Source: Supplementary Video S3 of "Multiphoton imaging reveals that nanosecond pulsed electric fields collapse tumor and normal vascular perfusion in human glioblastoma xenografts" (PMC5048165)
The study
The authors grow Japanese quail embryos in shell-less culture, some with grafted human glioblastoma cells, and use intravital two-photon microscopy of the chorioallantoic membrane (CAM) to test how very short, high-voltage pulses act on living tissue.

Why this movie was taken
It belongs to the experiments on the CAM's own vessels, without tumour graft. Rhodamine B-dextran 70K (red) was injected into the circulation, so red marks the fluid inside capillaries and larger vessels; there is no cell marker. The single panel is a 3D rendering over time (case 2) in a box of about 500 x 500 x 400 µm. A single 10 ns pulse (about 35-45 kV/cm in the main experiments) was given at t = 6 min through electrodes on either side of the field. The printed clock runs from 0 to about 24 min; the methods give one stack every 5 min. Scale bar 100 µm.

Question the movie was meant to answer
Does a single pulse affect the dye-filled capillaries and larger vessels of the normal CAM, and if so how, where and when?

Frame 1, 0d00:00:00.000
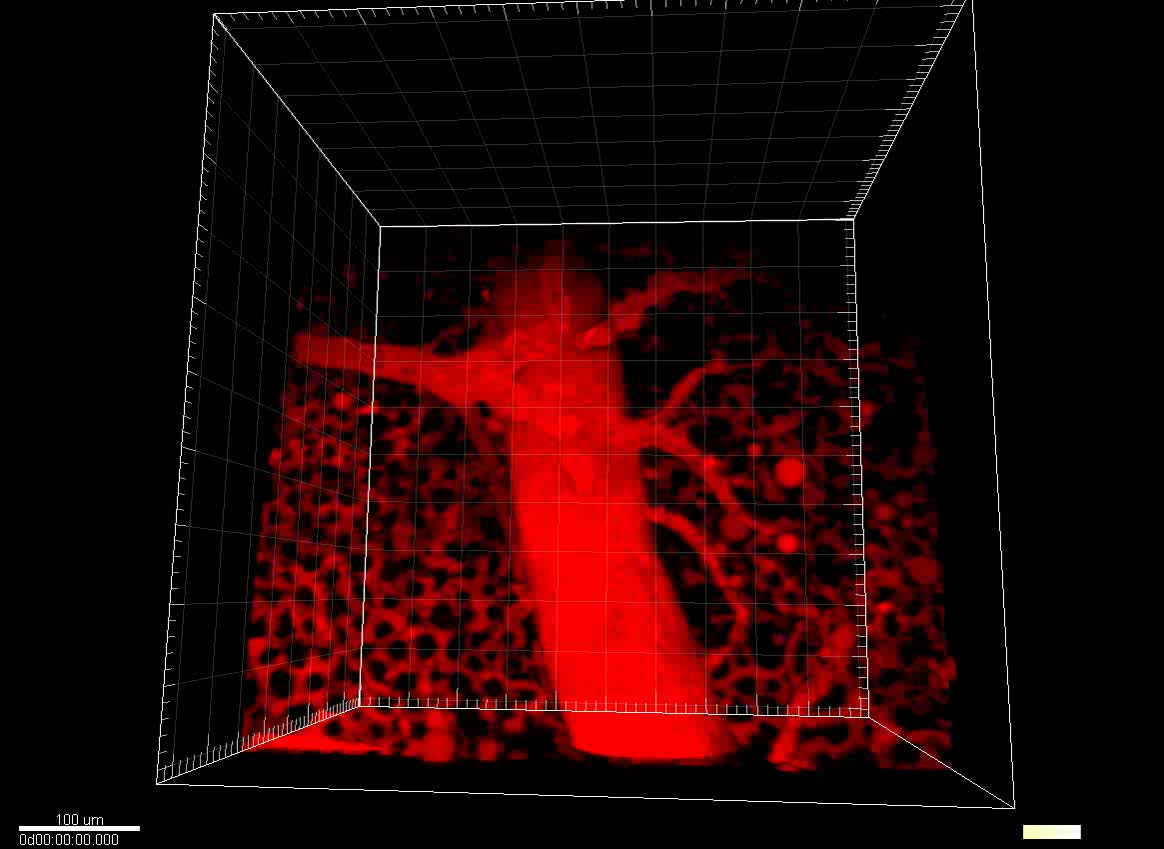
The chorioallantoic membrane is the embryo's breathing organ. Feeding and draining vessels run through its mesenchyme and connect to a flat, dense capillary plexus beneath or, later in development, among the cells of the chorionic epithelium, where blood exchanges gas with the air (PMC4821564). The 70 kDa dextran is about the size of albumin, so an intact endothelium should largely hold it in the plasma; its signal therefore reports open, dye-filled lumen, not the vessel wall.

At this point, before the pulse, the bed appears well filled and its barrier intact. A trunk vessel roughly 100 µm wide is brightly filled and joined by a large side branch, a second branch at its dim far end and several thinner ones; a still image cannot tell whether it is an artery or a vein. Beside it, the capillaries form a continuous honeycomb around dark tissue islands, and those islands show no obvious haze of escaped dye. A few round bright bodies on the side of the thin branches are unexplained, perhaps vessels seen end-on or cells that took up dye.

The 10 ns pulse is expected to charge and perhaps permeabilise cell membranes. Endothelial injury could leak dye into the islands, vessel-wall contraction could narrow the larger lumens, and interrupted perfusion could empty the capillaries. This frame is the baseline for telling these apart.

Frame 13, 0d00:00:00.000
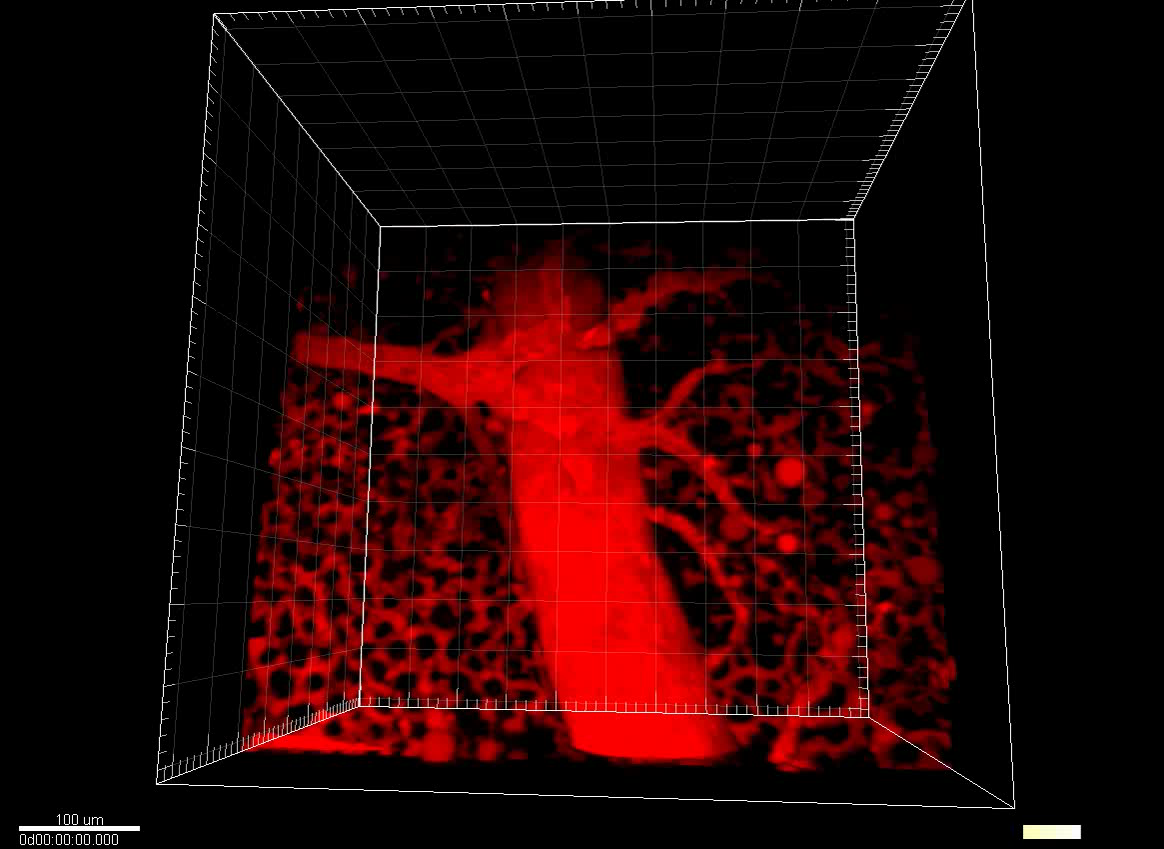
The vascular bed has not changed, and no physiological time has passed: the clock still reads zero, so this is the same pre-pulse volume held on display. The trunk, its side branches, the capillary honeycomb and even the round bright bodies keep the same outline and filling. The slight differences in brightness are no more than video flicker.

This is therefore not independent evidence that the vessels are stable. Flowing plasma, vessel tone and slow dextran leakage could only be judged from a newly acquired stack. With stacks about 5 min apart, rapid changes in blood flow or brief vasomotion could also fall between time points. The baseline reading stands: the lumens are open and filled, and the tissue islands show no obvious escaped dye. The next stack, if taken before the pulse at 6 min, would show how much this bed drifts on its own.

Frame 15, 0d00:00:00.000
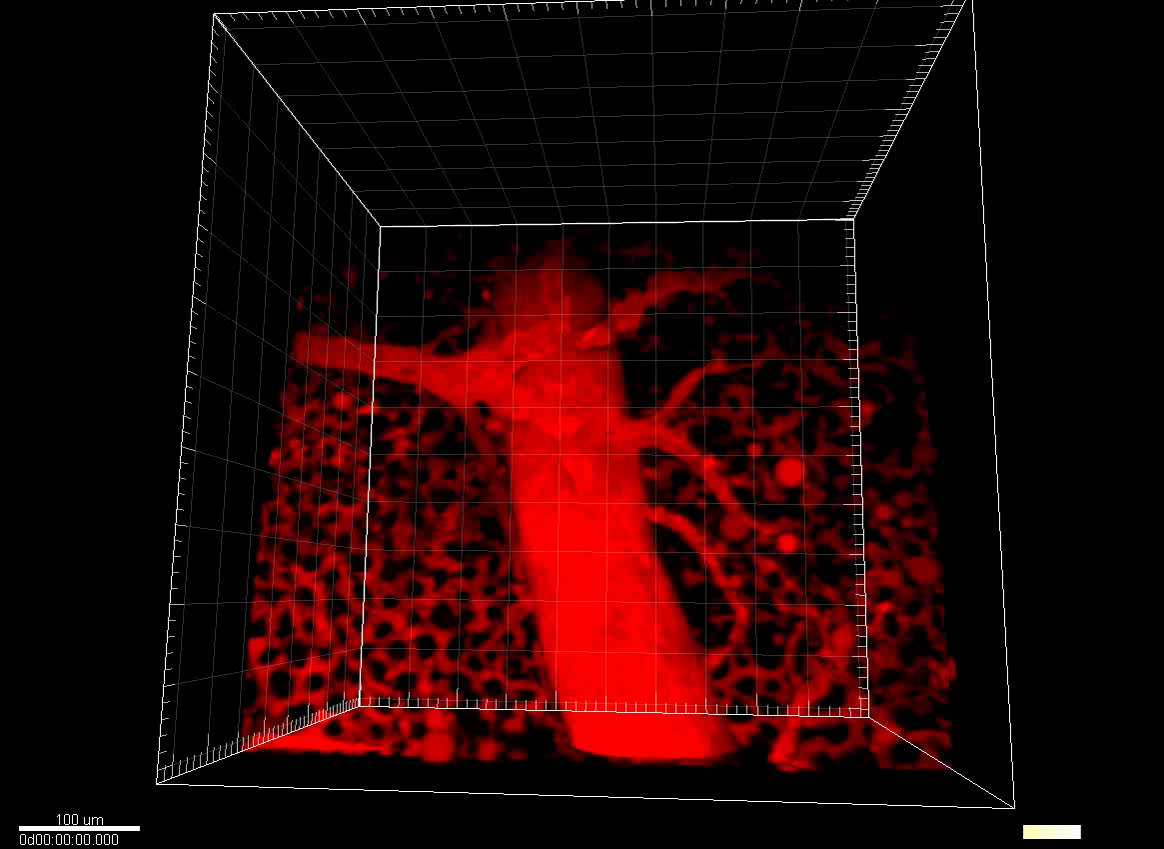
The vessels are still at the pre-pulse baseline: the clock has not left zero, and the trunk, its branches, the capillary honeycomb and the round bright bodies are identical, so this is the same stack still on display. It adds no evidence about blood flow, vessel tone or dextran retention.

The held volume does show what the pulse could act on. The thin branches leave the trunk and run out toward the capillary plexus, so a narrowing of the trunk or of these branches could starve the capillaries they supply, or, if they are veins, hinder their drainage. Capillaries could therefore lose dye after the pulse without being injured themselves. Direct capillary damage would be better supported if the plexus changed while the trunk and branches kept their width, especially if dextran appeared in the tissue islands.

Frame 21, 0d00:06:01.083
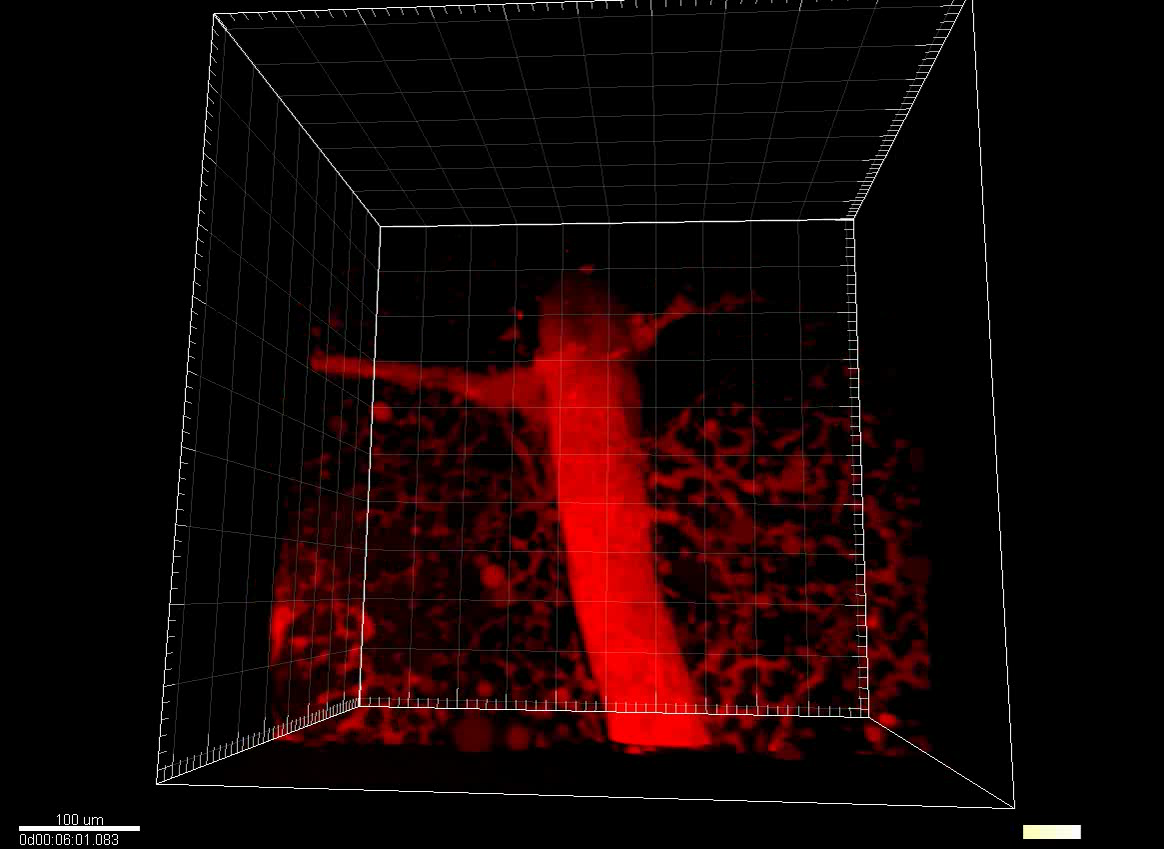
The larger vessels have narrowed sharply and the capillary plexus has lost much of its dye, in the first new stack, stamped close to the scheduled pulse. The trunk has lost about a third of its width and its side branch is roughly half as wide near the trunk. The branch at the trunk's far end is also thinner. The trunk remains bright with crisp edges, so dimming alone is unlikely to explain this.

Vessel-wall contraction is the likely cause if the pulse came first: it probably depolarised or permeabilised smooth muscle, letting calcium in. Electroporating pulses constrict normal vessels at once in mouse skin (PMC3608732), though those pulses differ from a single 10 ns one. A fall in filling pressure could also shrink the lumen.

The honeycomb is broken into thin, faint fragments, more so on the side-branch side than across the trunk, and the thin branches are hard to trace. Capillaries lack a muscle coat, so reduced inflow, compression or direct endothelial injury could empty them. The islands show no clear haze, giving no sign of gross leakage. The baseline's round bright bodies are no longer recognisable and a different one appears across the trunk. The tissue has also shifted, so some capillary loss may be a change in imaging depth.

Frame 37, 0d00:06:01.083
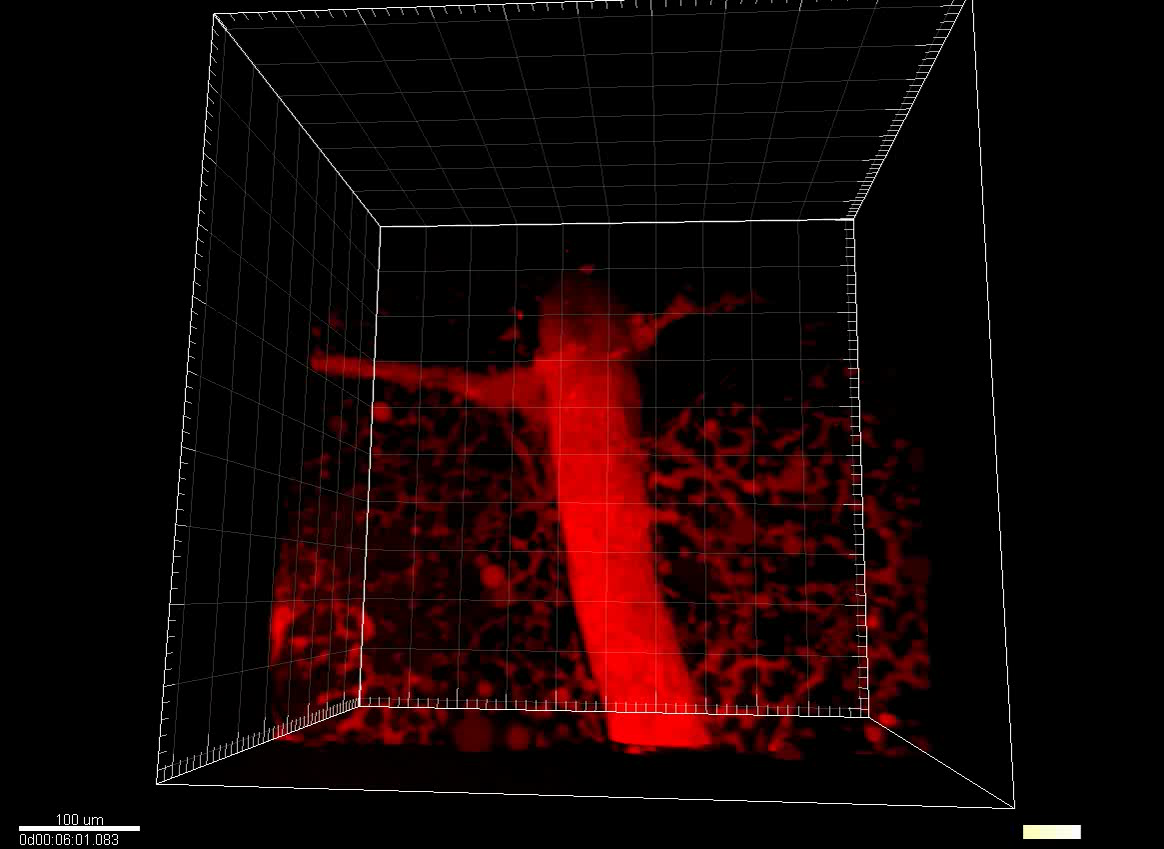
The vessels show no further response: the clock still reads 6 min 1 s, so this is the same stack held on display. The narrowed trunk, the thin side branch and the broken capillary plexus are unchanged, which says nothing about whether the constriction is holding, deepening or relaxing.

The held volume does show that the capillary loss is incomplete. Short branching segments beside the trunk still contain dextran, while neighbouring links are dark. That patchiness would fit some paths closing or losing inflow while others stay open, although stagnant plasma trapped in a segment would look just as bright, so retained dye does not prove flow.

The one-second delay should not be read literally, because the stamp does not fix when the pulse fell relative to the scan. In two other pulsed beds of this study, a stack stamped 5 min 57 s already shows a main vessel about 40% narrower, while one stamped about 6 min 27 s still shows the baseline width. The constriction here is therefore probably a response to the pulse, but its delay cannot be measured. Recovery of width and capillary filling in the next stack would favour reversible constriction; spreading dye in the islands would point to endothelial injury.

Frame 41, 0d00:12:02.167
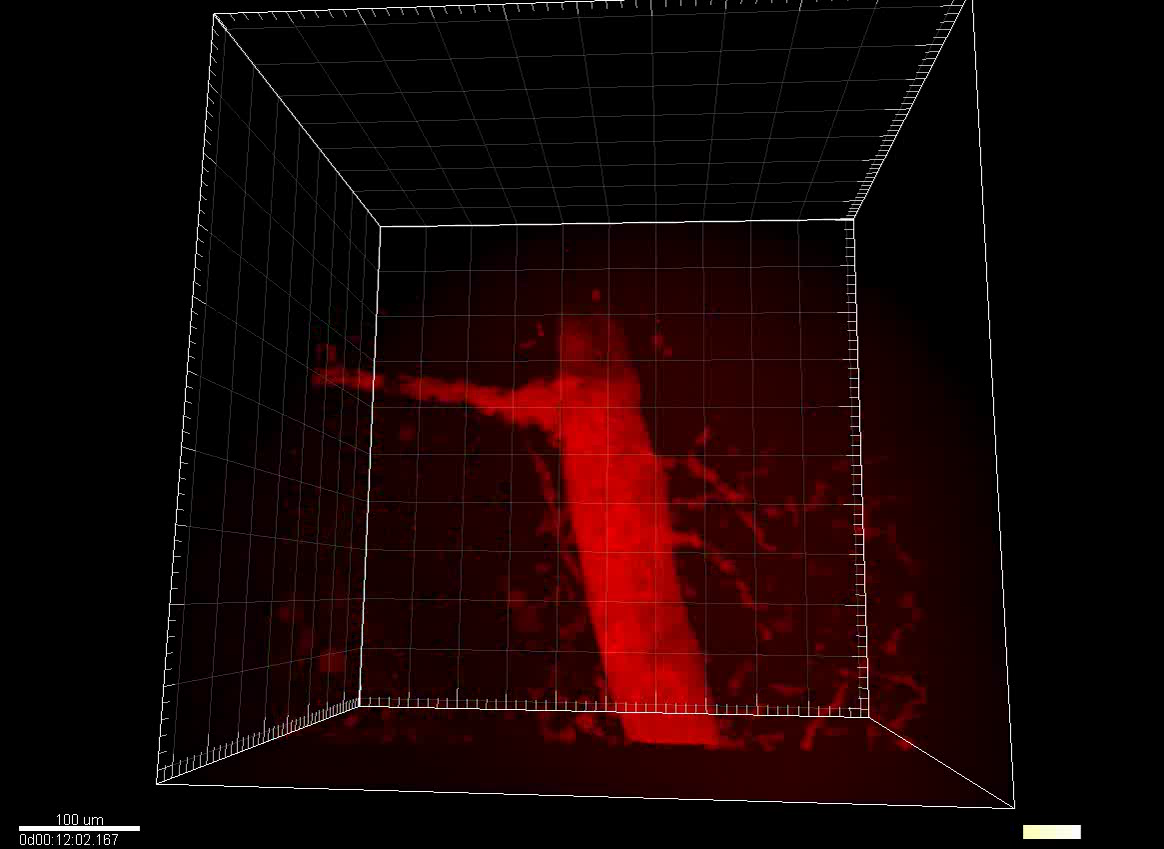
The capillary bed has now almost completely lost its dextran about six minutes after the scheduled pulse, so the loss of filling has progressed rather than reversed. On the side-branch side of the trunk the honeycomb is gone; on the other, only a few thin branches and scattered fragments remain filled. The trunk holds roughly its narrowed width, which argues against quick relaxation, while its side branch has become ragged and broken, suggesting uneven closure or patchy filling. The branch at the trunk's far end has almost disappeared, so emptying is not confined to capillaries, although the far end of the trunk has dimmed too and loss of signal with depth could hide that branch.

A faint haze now covers the formerly dark tissue as the trunk dims. Endothelium permeabilised by the pulse, or with opened junctions, could let dextran escape and lower its plasma level. However, the haze is a smooth, rounded field that ignores vessel outlines, is brighter across the trunk than on the emptier side-branch side, and reaches the face of the imaged volume, beyond the plexus. Dye or fluorescence in overlying fluid, or rescaled background, would fit at least as well as dextran in the islands.

Constriction starving the capillaries remains the better supported explanation; leakage could add to it.

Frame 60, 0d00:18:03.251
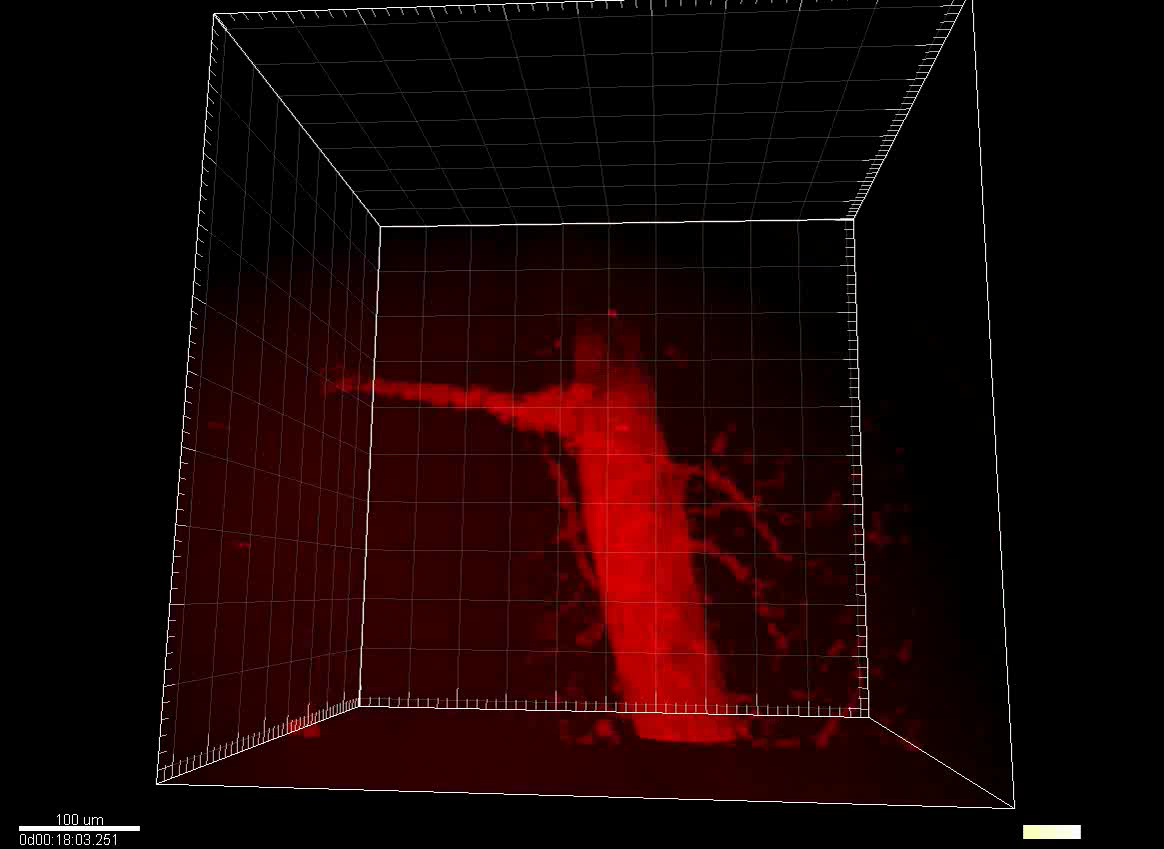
The vascular bed is still failing to recover twelve minutes after the scheduled pulse. The trunk keeps about the same narrowed width, so its constriction is probably sustained. The capillary honeycomb has not refilled: the last faint patches beneath the side branch have gone, and the outlying fragments across the trunk have thinned. The side branch is continuous again though still thin, so its earlier gap was probably uneven filling or partial closure rather than permanent rupture. The branch at the trunk's far end has not returned.

The haze has moved rather than simply grown: it has about doubled on the side-branch side, where the capillaries emptied most, and halved across the trunk. Dextran leaking into tissue should spread and blur from its source; diffusion alone would not carry the whole rounded patch sideways, away from where it was strongest. The patch still reaches the face of the imaged volume and no plume leads from a particular vessel, so moving surface fluid, a tilted membrane or shifting background light explains it more readily. Some leakage could be hidden beneath it.

Thin branches close to the trunk still hold dye with crisp edges, so the loss remains most severe in the capillaries.

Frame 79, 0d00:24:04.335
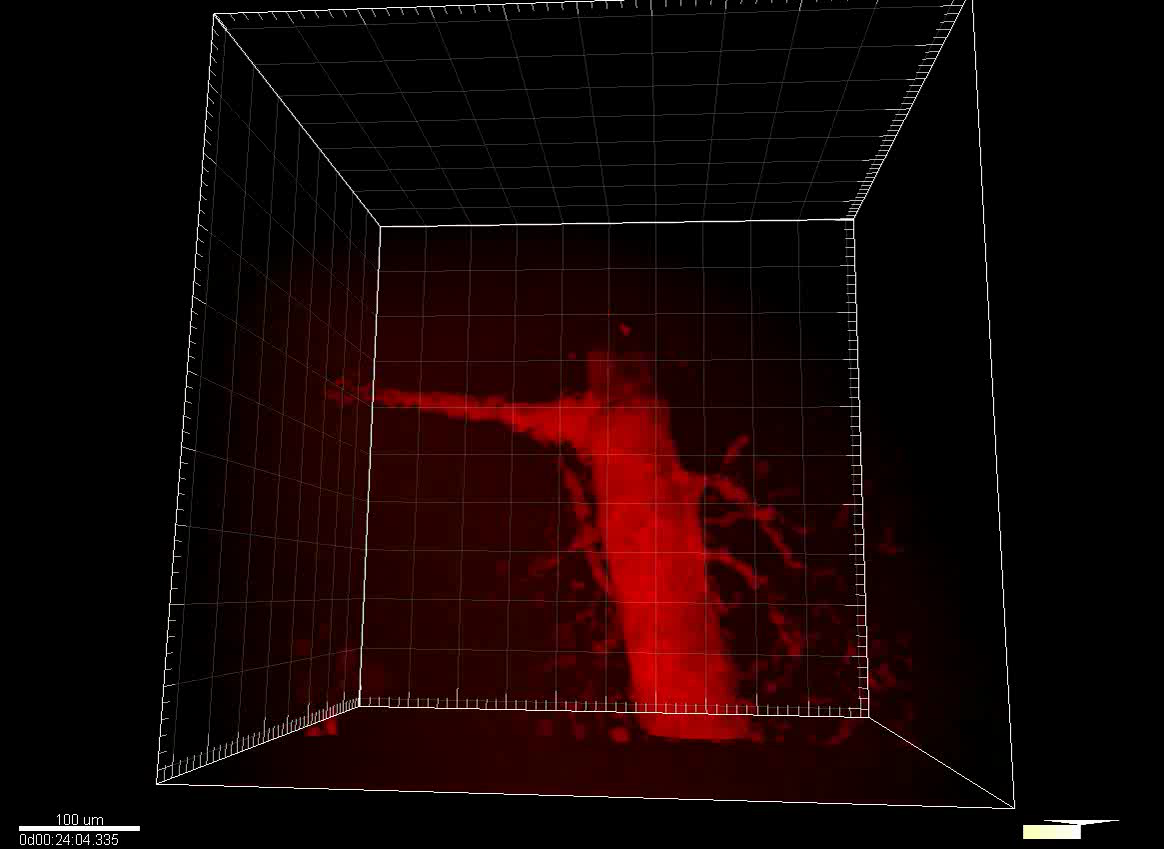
The vascular bed remains largely shut down 18 minutes after the scheduled pulse, with little further change. The trunk keeps its narrowed width and the side branch stays thin, so the constriction has probably outlasted any brief pulse-triggered contraction, perhaps through lasting calcium overload or injury in the wall, or low filling pressure. In mouse skin, by comparison, the arrest of perfusion after longer electroporating pulses lasts about 8 min (PMC3608732).

A few faint patches have appeared beside the trunk and in the outlying tissue below the side branch, but the honeycomb has not re-formed. They could be slight capillary refilling, or segments brought into view as the whole bed shifted sideways. The thin branches beside the trunk still hold dextran with crisp edges, so the lasting loss remains concentrated in the capillaries.

The haze has retreated from the far side-branch edge and weakened rather than accumulating. In two other pulsed beds of this study, extravascular signal kept brightening through the last stacks and buried the capillary pattern, so this bed lacks that course. Clearance or fluid movement could also thin escaped dextran, leaving leakage possible but unproven.

